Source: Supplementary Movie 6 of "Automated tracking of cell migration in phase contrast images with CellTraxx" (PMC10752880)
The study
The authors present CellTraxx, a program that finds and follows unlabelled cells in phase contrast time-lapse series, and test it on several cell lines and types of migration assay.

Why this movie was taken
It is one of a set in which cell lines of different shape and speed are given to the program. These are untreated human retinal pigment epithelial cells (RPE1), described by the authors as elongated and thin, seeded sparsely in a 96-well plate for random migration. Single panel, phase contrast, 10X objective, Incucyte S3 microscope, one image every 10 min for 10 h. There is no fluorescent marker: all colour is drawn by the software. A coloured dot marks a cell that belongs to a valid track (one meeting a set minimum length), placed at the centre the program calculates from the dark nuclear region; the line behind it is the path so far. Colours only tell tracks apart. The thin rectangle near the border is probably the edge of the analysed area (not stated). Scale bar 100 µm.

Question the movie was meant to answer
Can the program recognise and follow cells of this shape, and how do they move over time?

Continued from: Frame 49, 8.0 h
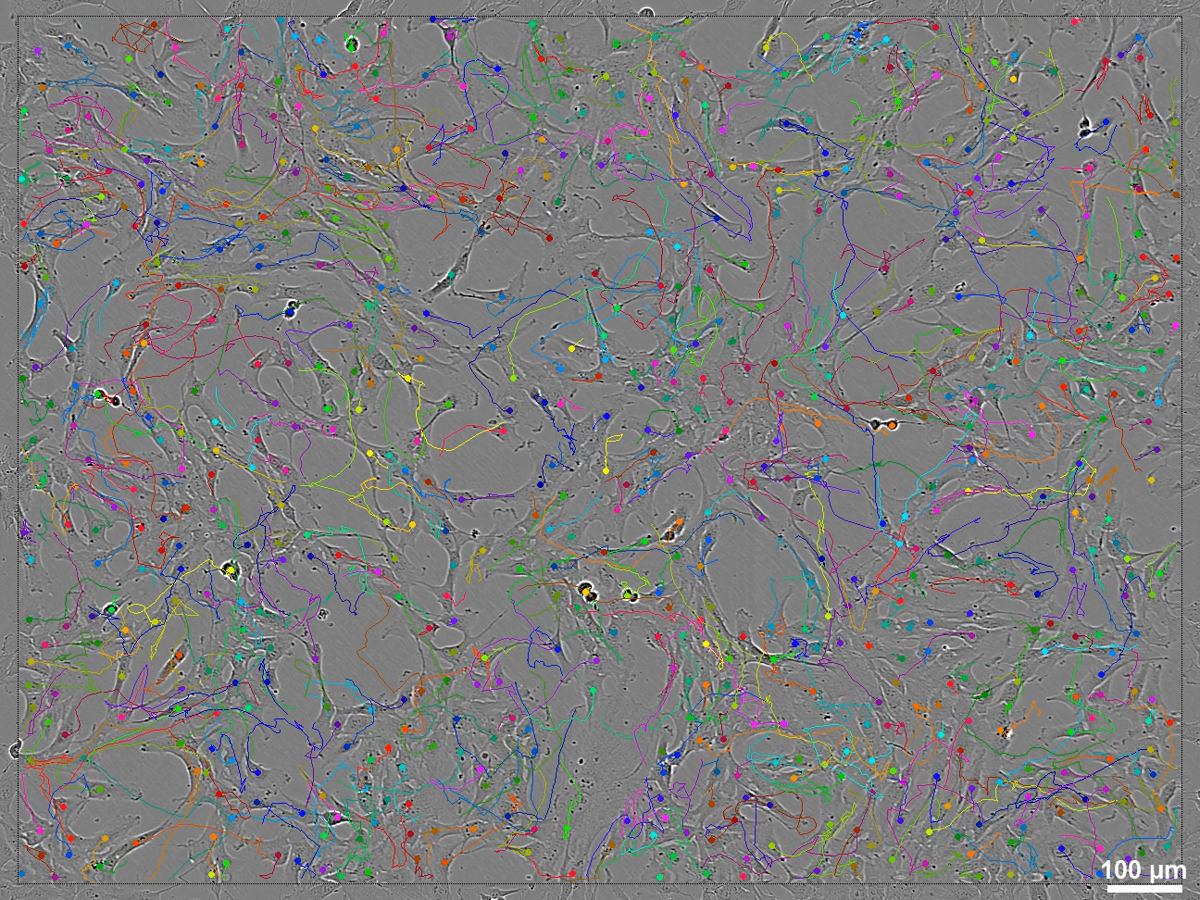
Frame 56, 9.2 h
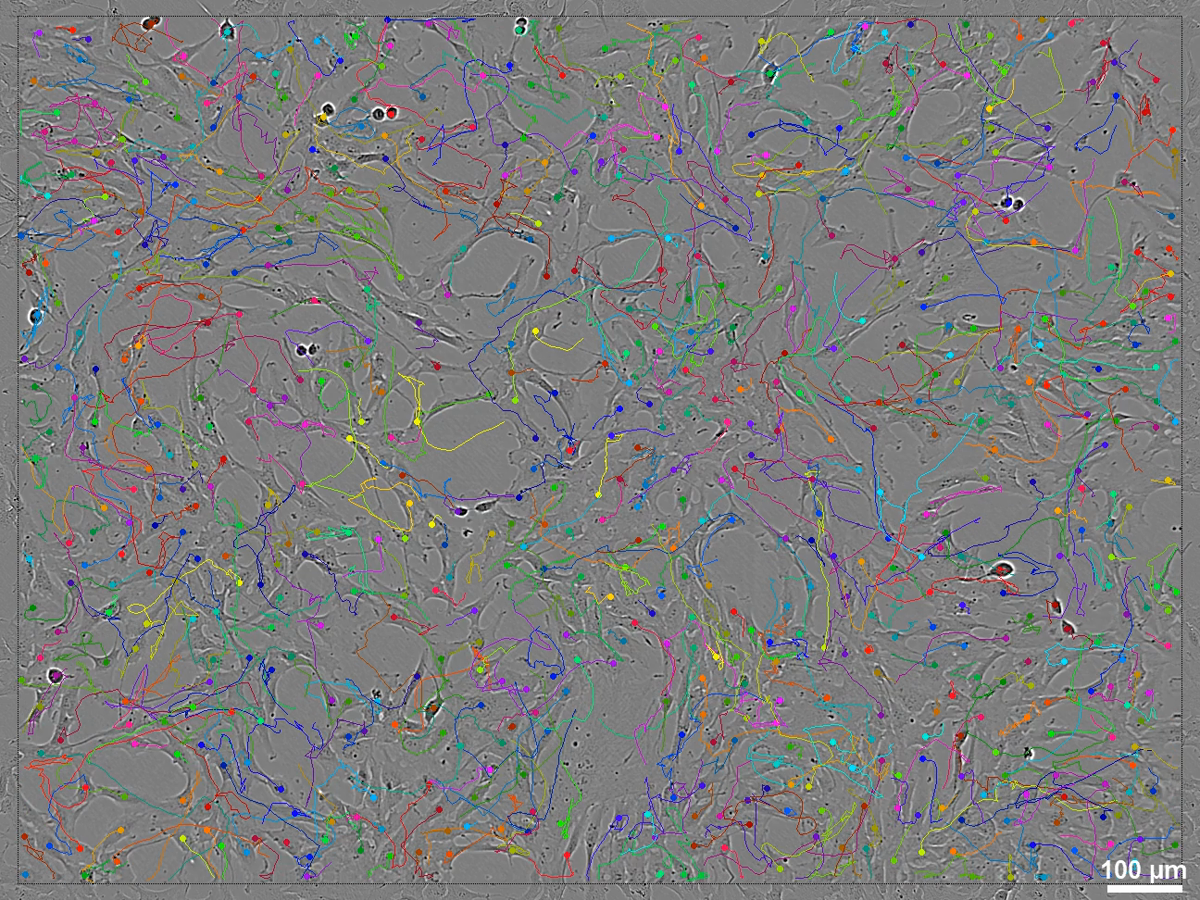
The RPE1 cells still divide singly amid crawling neighbours, with about a dozen rounded or paired at 9.2 h. They are also slowing: typical nuclei now move at about 0.4 µm/min, against about 0.54 in the first hours, probably because crowding leaves less free edge for a lamellipodium. The stretched pair on the right-hand strand had flattened into a thin spindle shape along it by 8.2 h and was no longer refractile by 8.3 h, supporting the idea that daughters inherit the mother's axis and stay in the strand. Nearby, a contracted cell at 8.2 h is a pair by 8.3 h and has respread by 8.7 h. Beside it, a crawling spindle shows a bright, tapered body and trailing process at 9.0 h, then a compact oval at 9.2 h, so it may have left crawling for mitosis within one or two images.

The irregular body at lower right has drifted further without respreading or pairing, which favours dead material carried by cells. The oval gap left of these cells still has a smooth, curved upper rim, perhaps because the bordering cells crawl along it or pull their edges taut between adhesions. Even so it has lost roughly a quarter of its area since 8.0 h, mainly as cells push into it from below.

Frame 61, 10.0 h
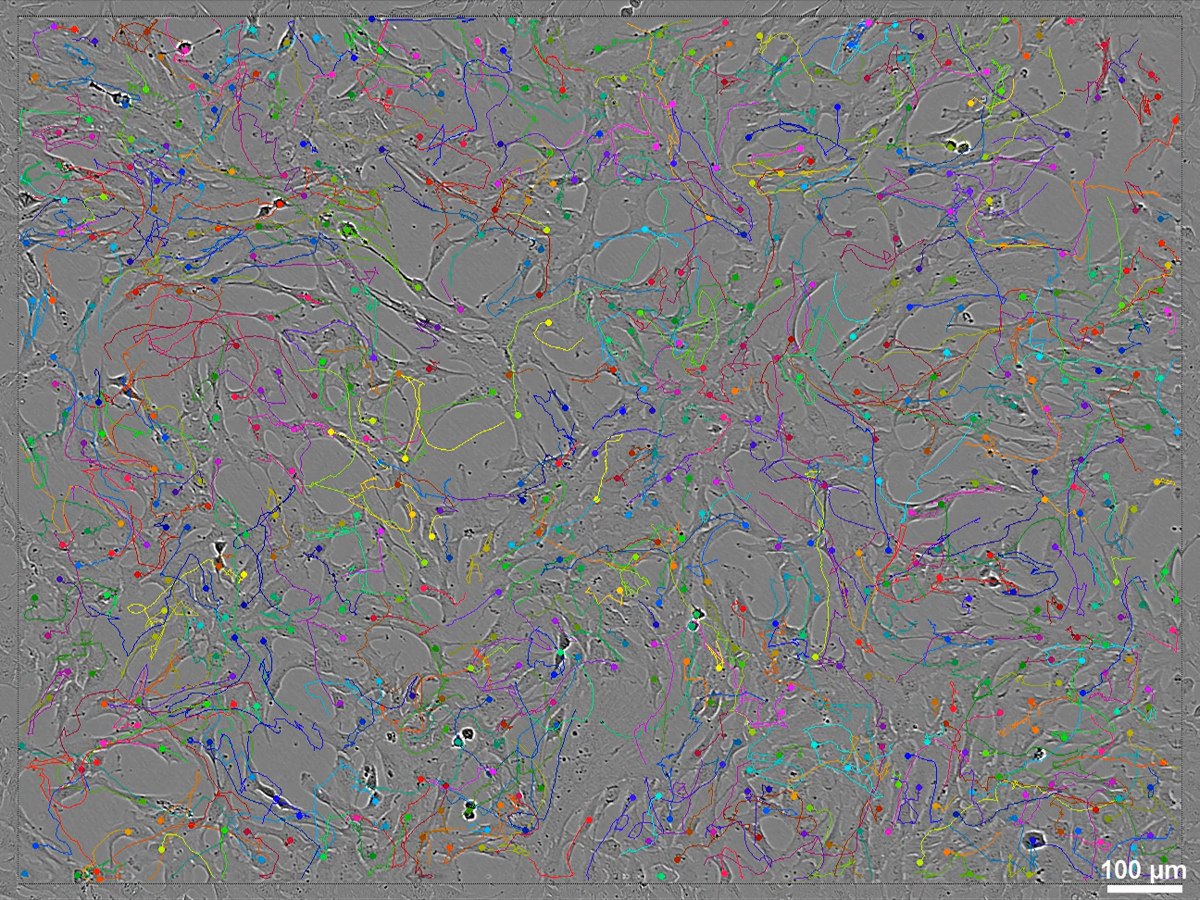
The RPE1 cells end the 10 h crawling independently and dividing one at a time, with roughly a dozen rounded or paired. At the lower rim of the central oval gap, a cell compacts at 9.5 h, is a pair by 9.7 h and has nearly flattened by 10.0 h. On the strand just left, a tapered cell at 9.8 h is a pair by 10.0 h, its daughters stacked along the strand, another case consistent with retraction fibres preserving the mother's axis. The contracting spindle at right is double at 9.3 h and has lost its refractility by 9.5 h, so it probably was in mitosis. Beside its daughters a compact body becomes round and refractile at 9.8 h, either a neighbour entering mitosis or a daughter rounding again.

The oval gap is now clearly smaller. Its upper rim stays curved, but cells and thin processes cross the lower and right sides, so the cells are filling it rather than only circling it. Across the field, open plastic is down to little more than a tenth, from about a third at the start. Many paths loop or double back, so front–rear polarity probably persists over short runs but is reset by rival protrusions, contacts and division. Movement therefore explores locally, with no shared direction. The irregular lower-right body remains compact, still favouring dead material.

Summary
Each RPE1 cell crawls on its own, probably by actin-driven protrusion, integrin grip and myosin contraction, and pauses briefly to divide. At 0 h the cells are attached spindles and fan-shaped cells in loose chains. By 1.3 h they move without a common heading, the fastest at about 1 µm/min and typical cells at about half that. Through 2.7–5.8 h, paths curve, zigzag or follow strands of aligned neighbours, so contacts probably steer cells alongside spontaneous changes of polarity. Cells enter division singly throughout: a spindle shortens, rounds, cleaves and respreads, often within 0.5–1 h. About ten are rounded or paired at 0 h, about twenty at 2.7–3.8 h, about fifteen by 5.8–7.0 h and a dozen from 8.0 h. Two cells, at 4.7 and 7.0 h, form three lobes and then respread, probably dividing three ways. Meanwhile the population becomes denser, open plastic falls from about a third of the field to little more than a tenth, and typical speed drops from about 0.54 to 0.41 µm/min. Growth and continued crawling together bring the cells toward a sheet, still incomplete at 10 h.

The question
The movie answers it partly. CellTraxx marks most thin nuclei at 0 h and builds long paths by 2.7 h, through elongated, crowded and some rounded cells, so recognition and following are feasible for this shape. Some cells stay unmarked. Abrupt angular zigzags, clear at 5.8 and 8.0 h, probably include misplaced centres or swapped identities in overlapping cells, and no manual tracks are shown to measure error. The fall in marked cells after about 8.5 h probably comes from the minimum track length, which late arrivals cannot meet, and not from cell loss. For movement, cells migrate individually. Over an hour a typical cell ends 20–30 µm from its start, at about 85–90% of its path length, so short runs are persistent. Over nearly the whole movie that ratio falls to about 40%. Headings are no more shared than chance, although close neighbours are weakly aligned.

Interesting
First, division and crawling both decline as the field fills. Rounded or paired cells fall from about twenty to a dozen while the population grows, so the dividing fraction may more than halve, and the same tracked cells slow too. Crowding may cause both, or a wave of divisions after seeding may be fading. Confidence is moderate for the slowing and low to moderate for division, since counts are small and rounding is harder to see among crowded cells. Several seeding densities with a FUCCI cell-cycle reporter would separate these.

Second, two cells appear to divide three ways. In other cells this follows extra centrosomes or tetraploidy, especially with defective p53 (PMC3208627), but the cause here is unknown. Confidence is moderate for three-lobed cleavage and low for three viable daughters. A chromatin and centrosome marker would test it.

Third, some daughters separate along the mother's long axis, as in the strand pair at 8.0 h, so division may extend strands. Confidence is moderate for these cases and low as a rule. Measuring many division angles, then repeating on micropatterns that set where retraction fibres attach, would test it.

